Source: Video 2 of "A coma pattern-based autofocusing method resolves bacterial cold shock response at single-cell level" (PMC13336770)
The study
The authors built a microscope with a reflection-based laser autofocus, called LUNA, and a water-filled incubator that can be cooled rapidly. They use it to study how single Escherichia coli cells respond to a sudden temperature drop (cold shock).

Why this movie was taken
It is a time-lapse of one imaging site from a cold shock experiment with the autofocus running before each image. E. coli K-12 (probably MC4100; the caption does not give the strain) sit in a microfluidic chip of narrow parallel microchannels, each with one rounded closed end and one end open to a main trench carrying fresh medium. Phase contrast, ×100 oil objective, no fluorescent marker; single panel, images resized to half. Cells are grown at 37 °C, then iced water is used to bring the incubator to 14 °C within about 5 min. Images are about 1 min apart. Printed text gives time (T, min; cold shock at 0), temperature and Z position; the clock runs from -60.2 to 120.5 min. No scale bar.

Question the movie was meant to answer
What happens to the image and to the individual cells before, during and after a rapid temperature drop?

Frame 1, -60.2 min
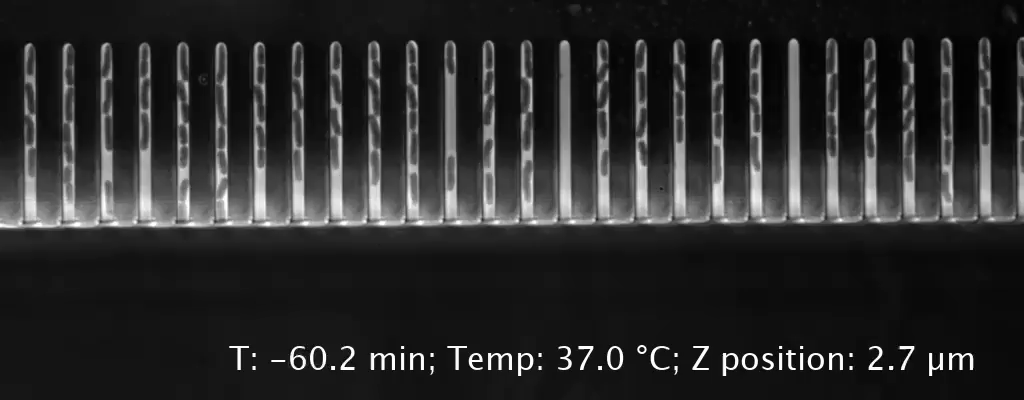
Each narrow channel houses a small lineage of *E. coli*. A founder or "mother" cell sits at the closed end, and as the cells elongate and divide, their descendants are pushed toward the main trench, where flowing medium carries them off. Nutrients diffuse in from the trench, so growth can stay steady for many generations while single cells are followed. Rods elongate by inserting new wall along their sides, and FtsZ directs septum formation at midcell. How fast they do so depends largely on ribosomes making protein. In other work, sudden cooling stiffens membranes, stabilises mRNA secondary structure and stalls translation initiation, until cold-shock proteins such as CspA help restore it. The experiment asks how individual cells pass through that transition: whether elongation and division slow together, and whether all cells respond alike.

An hour before the shock, at 37 °C, most channels hold files of intact, phase-dense rods, whose contrast reflects their packed cytoplasm. Lengths vary, and some short rods lie end to end like recently separated sisters, as expected of an unsynchronised, dividing population. Many files do not yet reach the open end, and two channels hold no cells, so loading was uneven and there is still room to fill. Growth itself cannot be judged from one frame.

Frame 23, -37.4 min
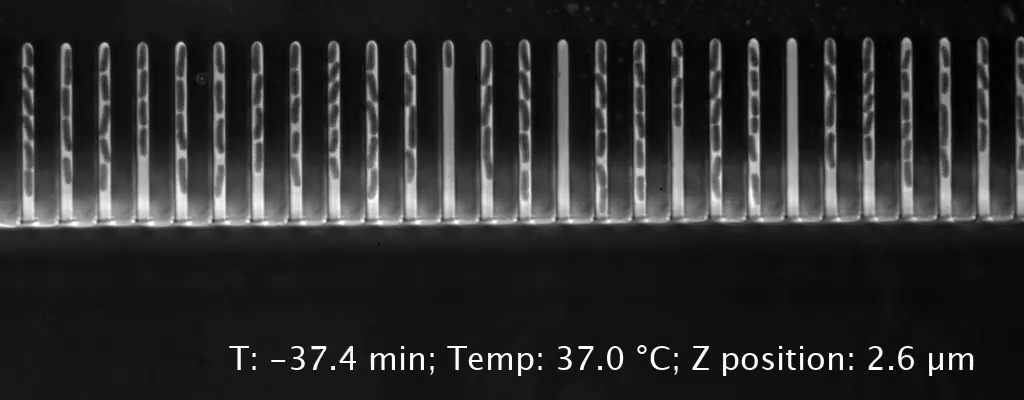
The lineages are growing and dividing steadily at 37 °C, and new cells at the closed ends are balanced by losses toward the trench. Beside the right-hand empty channel, one file lengthens for about 15 min until it nearly reaches the mouth, then shortens as its outermost cells disappear, probably carried off by the flow. On the other side of that empty channel, a long mother cell is replaced by two short rods between -48.8 and -44.6 min, a division. Other channels do the same at different times, so division is unsynchronised and growth continuous, as expected when ribosomes keep supplying wall-building and septum proteins.

This revises the earlier reading: the free space at the outer ends reflects turnover as well as uneven loading, since cells often leave before their file reaches the mouth. File length alone is therefore a poor measure of growth. The two empty channels stay empty, so the lineages remain separate. This is the baseline against which the cold will be judged.

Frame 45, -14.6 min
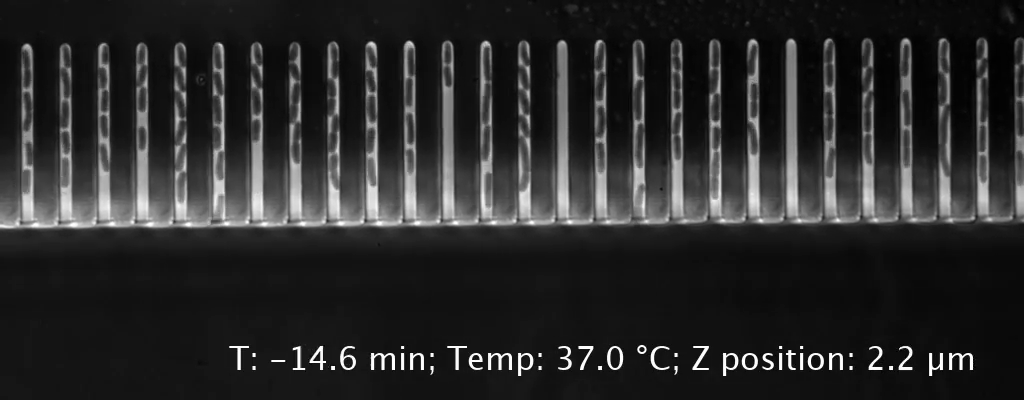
The population is still in steady 37 °C growth, and the clearest measure comes from the channel holding a single cell at its closed end. With no neighbours pushing on it, that cell lengthens to more than one and a half times its starting length in 23 min and now appears as two short rods end to end. That suggests a doubling time of very roughly half an hour, a useful reference for the cold. It also shows that a rod elongates and divides by its own synthesis; crowding is not needed.

Crowded lineages keep exporting cells. Left of the lone cell, one file grows almost to the mouth by -26.0 min, then shortens, regrows and shortens again. Elsewhere, single cells sit apart near the trench, probably drifting out. Many rods lie tilted because the channels are wider than the cells. Cytoplasmic contrast stays even, with no widespread lysis or arrest, so any later slowing would begin from healthy, unsynchronised growth.

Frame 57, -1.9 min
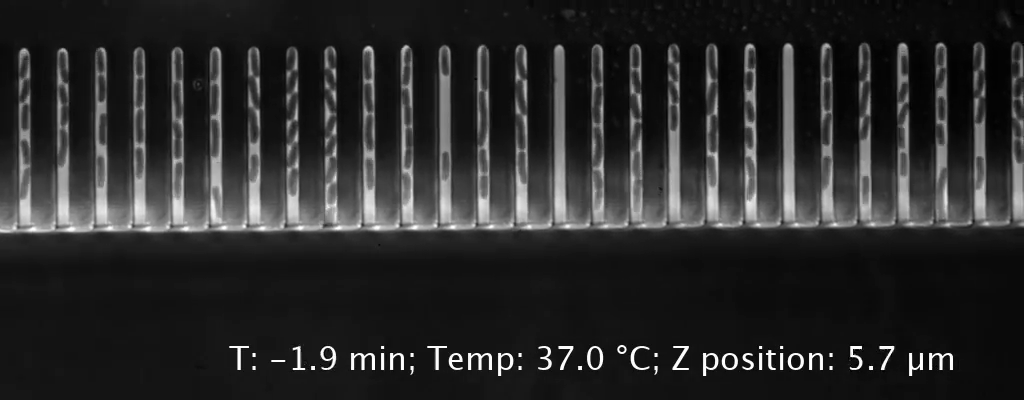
The lineages are still growing and exporting cells at 37 °C, so they will meet the cold in mid-growth. In the sparse channel, the two new sisters part by -12.5 min: one keeps the closed end while the other slips well down the channel and stays inside. Their septum has therefore fully split. The isolated sister is about 30% longer by -1.9 min, a doubling time near 28 min that matches the earlier estimate. The gap is drift, not growth.

In the left half, two neighbouring crowded files extend toward the trench, their rods tilted into a zigzag as they elongate in channels wider than themselves. A file nearby loses outer cells, then carries another toward the mouth, so turnover continues.

At -4.1 min loosely packed cells in several files slip outward together, opening gaps of up to about a cell length, and most are back a minute later. The channel mouths change shape in the same image, while the cells stay sharp. A brief pressure or handling pulse probably pulled on the files; growth is neither that fast nor reversible. Cytoplasm remains dense, I see no lysis or general arrest, and the temperature still reads 37.0 °C.

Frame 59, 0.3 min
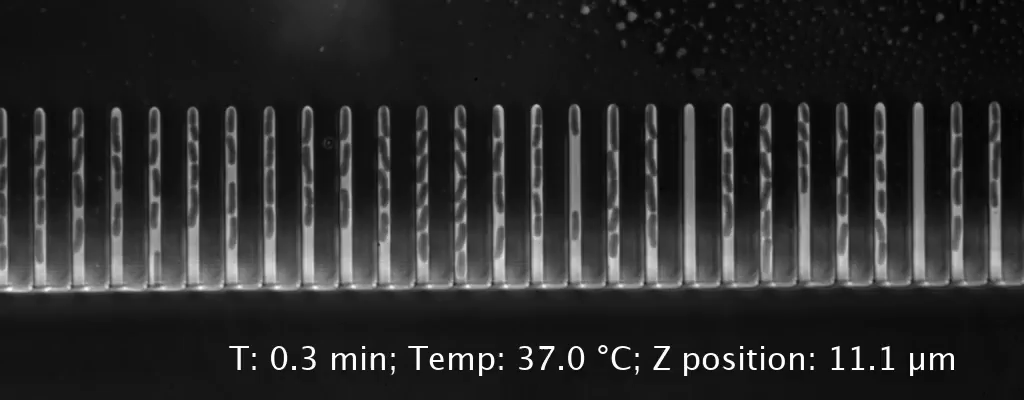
The lineages meet the nominal start of the shock still growing at the warm rate. Over about two minutes the two sisters in the sparse channel hold their positions and each lengthens by roughly 5%, as a doubling time near half an hour predicts. Individual rods elsewhere elongate at a similar pace, within the error of so short a window. Rods keep their shape and dense cytoplasm, so nothing in growth or form has yet responded.

Export to the trench continues. By -0.8 min, two detached outer cells have gone, one near the left side and one two channels beyond the right-hand empty channel, probably carried away by flow. In another left-hand channel, the outermost cell drifts down to the mouth.

The whole row and its cells move together by more than three channel spacings, so this is displacement of the chip or stage, not cell movement. The autofocus also corrects by 6.2 µm in the last minute, although the display still reads 37.0 °C. Early thermal contraction or mechanical disturbance could explain both, but neither shows that the cells have cooled.

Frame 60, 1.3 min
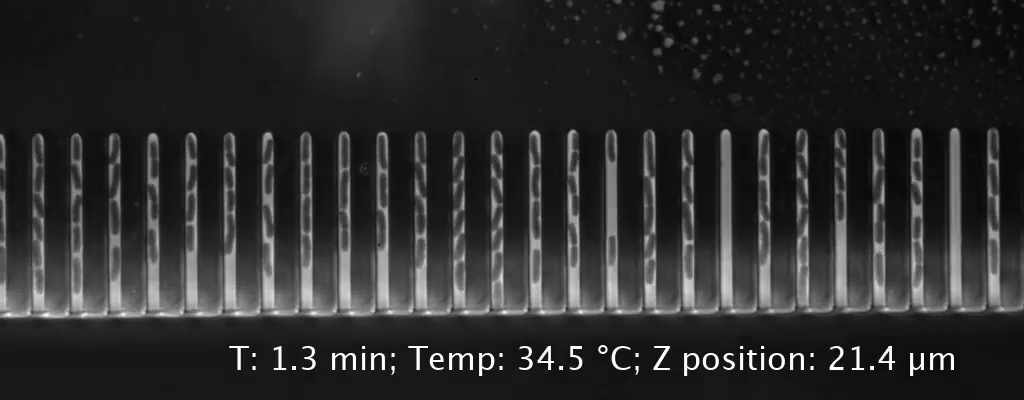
The cells have begun to cool, but only mildly, and they show no visible response yet. The displayed temperature has fallen to 34.5 °C. In other work, *E. coli* at this temperature simply grows slightly more slowly as its enzymes and ribosomes slow; the translation block of cold shock needs a much deeper drop. Elongation over one minute would be about 2%, too little to measure here. The rods remain dense and intact, without shrinkage or lysis, and both sisters in the sparse channel keep their lengths and spacing.

The row has moved sideways by about one channel spacing, so each lineage now lies one place to the right. Matched that way, nearly all files keep their order and gaps. One loss is clear: the cell previously at the mouth of a left-hand channel is gone, probably swept away by flow. The shift and the further 10.3 µm Z correction now fit thermal contraction of the apparatus better, as they accompany measured cooling.

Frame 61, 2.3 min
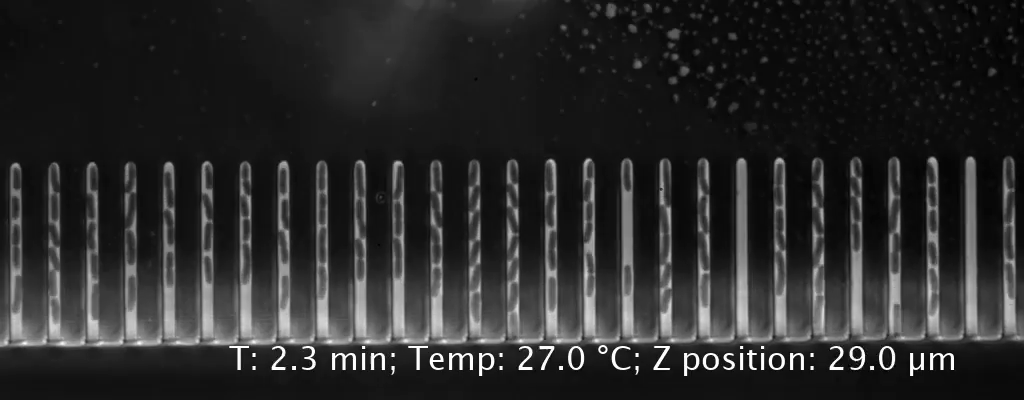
The cells are now cooling quickly, by 7.5 °C in one minute, but at 27.0 °C they are still above the cold-shock range and have not visibly responded. In other work, *E. coli* shifted between about 37 and 20 °C mostly just grows more slowly as enzymes and ribosomes slow together (PMC7940435), so elongation here is probably heading toward roughly half its warm rate. Membrane lipid synthesis may already be adjusting: a temperature-sensitive branch point between the enzymes FabI and FabB shifts flux away from saturated fatty acids within minutes of a 37 to 13 °C drop (PMC11525553). Neither change could show in one minute.

Matched channel by channel, the lineages keep their order. Both sisters in the sparse channel keep their separation and show no measurable change in length beyond the 1–2% expected, and the rods remain dense, without shrinkage or lysis. Some rods re-tilt and shuffle: in one left-hand file, the second cell slides outward and closes the gap below it. That is passive movement of loosely packed cells, not growth. The further row displacement and 7.6 µm Z correction again fit contraction of the apparatus.

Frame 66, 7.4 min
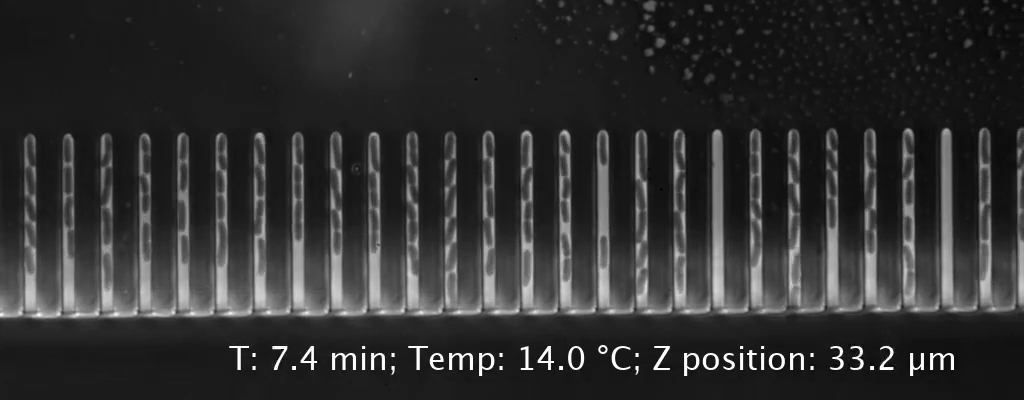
The cells have now entered cold shock, and their elongation has already fallen to about half the warm rate without stopping. They pass from 27.0 to 16.5 °C in two minutes, dip to 13.0 °C, then hold at 14.0 °C. Over these five minutes both sisters in the sparse channel lengthen by only about 5–7%, against roughly 13% at 37 °C, and individual rods in other channels slow to a doubling time near an hour. So the slowing begins during the drop itself, as expected if every enzyme and ribosome slows with temperature.

In other work, stabilised mRNA structure also stalls many ribosomes at start codons after a drop to this range, until CspA accumulates and helps them move on (PMC9947658). The same has probably begun here, but phase contrast cannot show it.

The rods stay dense and intact, without shrinkage or lysis, so rapid cooling has not ruptured them. I see no rod clearly complete a division, though several carry midcell constrictions.

Cells still leave: one near a mouth between the two empty channels by 3.3 min, and the outermost of a left-half file between 6.4 and 7.4 min. Flow and drift can remove cells without growth, so export does not show that division continues.

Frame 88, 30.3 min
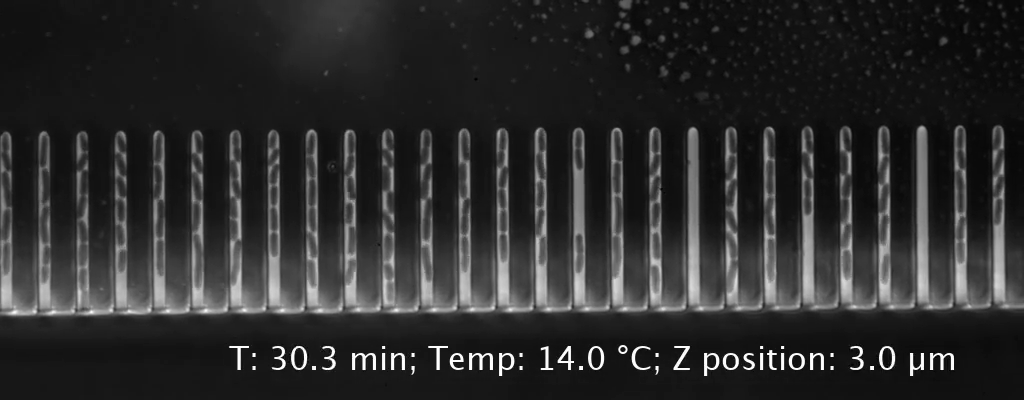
The cells have slowed sharply in the cold but keep elongating, with no pause visible at this time resolution. In the sparse channel, where crowding cannot mislead, each sister lengthens by about 22–25% in 23 min; at the warm rate each would have gained about 75%. Individual rods across the other channels agree: their doubling time lengthens from roughly 70 min just after the drop to about 85 min, against 30 min when warm. Both sisters also show a deepening midcell constriction by 30 min.

Division is not blocked. Just right of the right-hand empty channel, a long rod resolves into two from about 22 min, and in a left-half file a mother cell at the closed end resolves into two by 23 min. Their septa may already have been under way at the shock.

In other work, a bulk culture dropped from 37 to 13 °C stopped growing for about an hour (PMC11525553). These cells do not, so existing ribosomes, wall enzymes and precursors probably sustain growth while CspA and related proteins accumulate. Z continues drifting, so parts of the apparatus may still be cooling, and the cells could be warmer than the displayed 14 °C.

Outer cells still drift away, but the remaining rods stay dense and intact.

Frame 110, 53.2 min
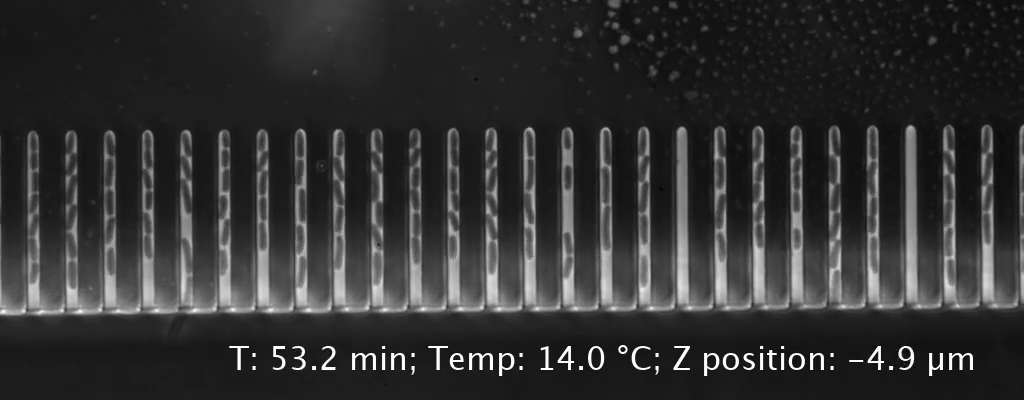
The cells are still growing and dividing after almost 50 min in the cold, slowly but without arrest. In the sparse channel both sisters resolve into two rods at about 33–37 min, and the pair at the closed end drifts apart by 46 min. Their mother had resolved into two near -20 min, so one cycle took about 55 min, stretched from the half-hour of warm growth. The sisters constrict at almost the same length as their mother did at 37 °C, within about 5%. Cold therefore delays division by slowing elongation, while the length at which the septum closes hardly changes. Only part of this cycle ran in the cold.

Individual rods across the row now double in about 100 min, some three times slower than when warm. The files just right of the right-hand empty channel creep outward by roughly 15–25% without visible losses, in line with that.

Translation is therefore probably reduced rather than abolished, with accumulating cold-shock proteins and surviving machinery supplying wall and septum synthesis. Elsewhere outer cells still leave, while the remaining rods stay dense and intact.

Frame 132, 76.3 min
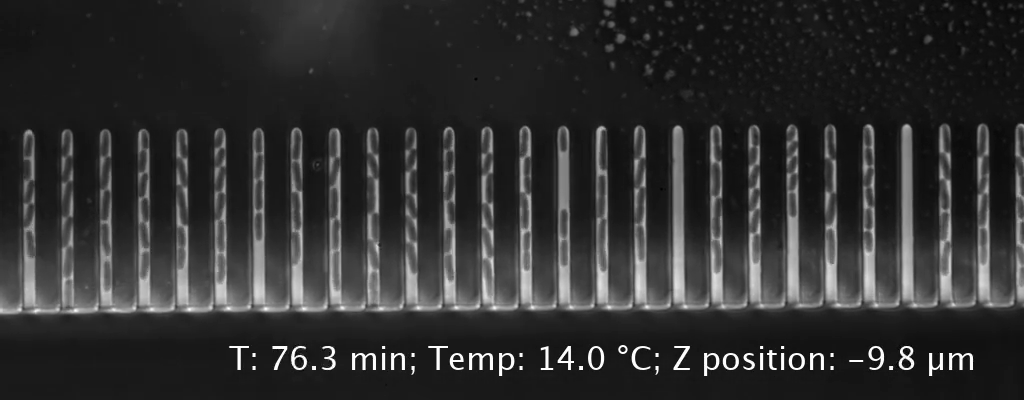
The cells keep elongating and dividing at 14.0 °C, at about the same reduced pace as before, with no clear arrest or rebound. Individual rods double in roughly 100–110 min; in the sparse channel, the outer daughter of the closed-end cell lengthens by about 20%. The second file right of the right-hand empty channel loses no visible cells and extends by about 18% in 23 min, so it lengthens because its rods grow, with little loosening. A long rod in its middle resolves into two by 69 min. Its inner neighbour loses an outer cell by 57.5 min, then regrows by roughly 13%.

This is faster than expected for the displayed temperature. In bulk cultures of another *E. coli* strain shifted from 35 °C, doubling took 3.3 h at 14 °C after a lag of about 2 h, and 1.9 h at 17 °C (PMC4057180). A difference in strain or medium, or cells warmer than the display, could account for it.

Reduced but continuing translation probably still supplies wall and septum synthesis, with CspA-family RNA chaperones and RNA helicases helping ribosomes read stabilised mRNA. Phase contrast cannot confirm this.

In the sparse channel, one outer cell has gone by 57.5 min, and the sister next to the closed-end cell later slides outward. That is drift, not growth. The remaining rods stay dense and intact.

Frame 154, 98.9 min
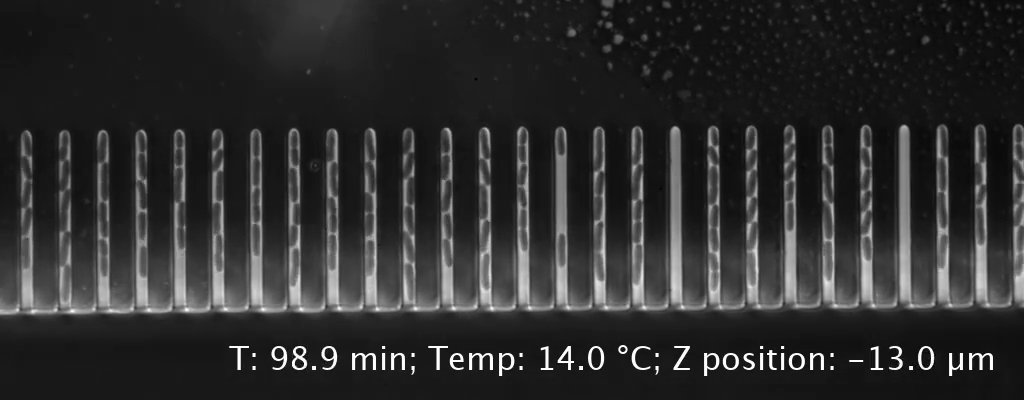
The cells keep growing slowly at 14.0 °C, with no rebound towards the warm rate. Individual rods now double in about 115 min, at most slightly slower than before; the outer cell of the sparse channel lengthens by about 13% in 18 min. Files give a similar picture. The second file left of the right-hand empty channel loses no visible cells and lengthens by roughly 12% in 23 min. The second file right of that empty channel loses its outermost cell by 80.5 min, then regrows by a similar fraction in about 18 min. The nearest left neighbour gains only some 6–7%, but its rods become more tilted, so file length understates their growth.

Division continues: in the file just right of the left empty channel, the outermost rod resolves into two at about 89–93 min.

This steadiness suggests that translation and wall synthesis have settled at a low rate, with cold-shock proteins probably already in place, though no molecular state is visible.

Outer cells still leave: one just right of the right-hand empty channel at 84.6 min, and another from the sparse channel by 80.5 min. The remaining rods stay dense and intact.

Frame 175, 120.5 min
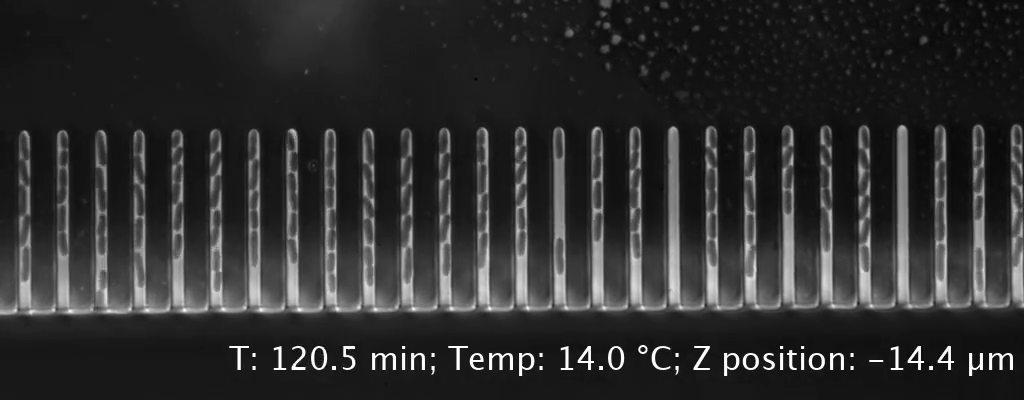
The cells end two hours of cold still elongating slowly, with no arrest or rebound visible. In the sparse channel the outer cell, with no neighbour touching it, lengthens gradually by roughly 12–13% in 22 min, and the closed-end cell does the same. That implies a doubling time near 120–130 min, about four times slower than when warm, and individual rods in the crowded files agree. Neither sparse-channel cell has divided again 75 min after their pair parted: both remain shorter than the length at which their parents constricted, as expected if division follows size. Because this growth is faster than reported near 14 °C in bulk culture (PMC4057180), the cells may be slightly warmer than the display.

The three crowded files nearest that channel and the left empty one creep outward, then abruptly lose outer cells at about 104, 107 and 114 min, and their remaining rods edge outward again. Growth probably brings cells to the mouth, where flow removes them. Division continues too: in the file just right of the sparse channel, the long mother cell resolves into two by about 115 min.

Wall synthesis evidently continues, probably supported by cold-adapted translation. Rods stay dense and intact, and lineages remain unsynchronised: cooling slows growth without visible killing.

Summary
Each microchannel houses an *E. coli* lineage. Its rods lengthen by inserting wall, divide, and push descendants toward the trench, where flow removes them. From -60.2 to about 0 min at 37 °C, the lineages grew and divided out of step, with outer cells lost and replaced; single rods doubled in about 30 min. The display fell to 27.0 °C by 2.3 min and 14 °C by 6–7 min, and elongation had already halved over 2.3–7.4 min. It then declined gradually, to a doubling time of about 70–85 min by 30 min, about 100 min by 53 min and 110–125 min by 120.5 min. Rods stayed dense and intact, without arrest, rebound or widespread lysis. Division continued: a long rod resolved into two from about 22 min, both sparse-channel sisters did so at about 33–37 min, and further divisions were visible near 69, 90 and 115 min. In other work, cold restricts translation until CspA-family proteins and helicases help restore it. That probably underlies part of this slowing, but the movie shows no molecules.

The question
For the image, the answer is fairly clear: between -1.9 and 2.3 min the row shifted by nearly five channel spacings, and Z rose from 5.7 to a peak of 37.4 µm at 4.3 min, then fell to -14.4 µm by 120.5 min. The rods nevertheless remained recognisable throughout. In the paper's companion movie with a commercial autofocus, cell outlines blurred by 11–15 min although cooling was slower and stopped near 25 °C. That supports effective focus correction here, though the chip and cooling were not matched. For the cells, steady warm growth gave way within minutes to slow elongation with continued division, without visible mass killing; in the paper's longer montage, which includes this field, most channels still hold intact-looking rods at 719 min. Any pause shorter than a few minutes, and differences between individual cells, remain unresolved.

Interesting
First, I saw no lag followed by recovery. Bulk cultures stopped for about an hour after a 37 to 13 °C drop (PMC11525553), or lagged about 2 h at 14 °C before doubling in 3.3 h (PMC4057180). Here growth was fastest just after the drop and sank slowly. Existing ribosomes may bridge acclimation while the apparatus, whose Z was still drifting, kept cooling; strain or medium may also differ. Confidence is high for continued growth and low for the cause. An in-chip temperature probe and a *cspA* reporter would test this.

Second, the sparse-channel sisters, born together at similar length, constricted within a few minutes of each other and at nearly the same length as their mother had at 37 °C, though the cycle took about 55 min. Division may follow added length rather than time, as the adder model proposes (PMC5895768). With one pair, confidence is low. Measuring length at birth and division across many cells before and after cooling, with labelled FtsZ and a replication marker, would test it.

Third, when that closed-end pair parted near 46 min, the closed-end newborn was about 10–15% shorter than its sister, whereas the other cold pair and the warm pair differed by only about 5%. Cold may disturb Min-based septum placement, but tilt or a pole hidden in the curved end could explain it. Confidence is very low. Measuring daughter asymmetry before and after cooling, with MinD imaging, would test it.

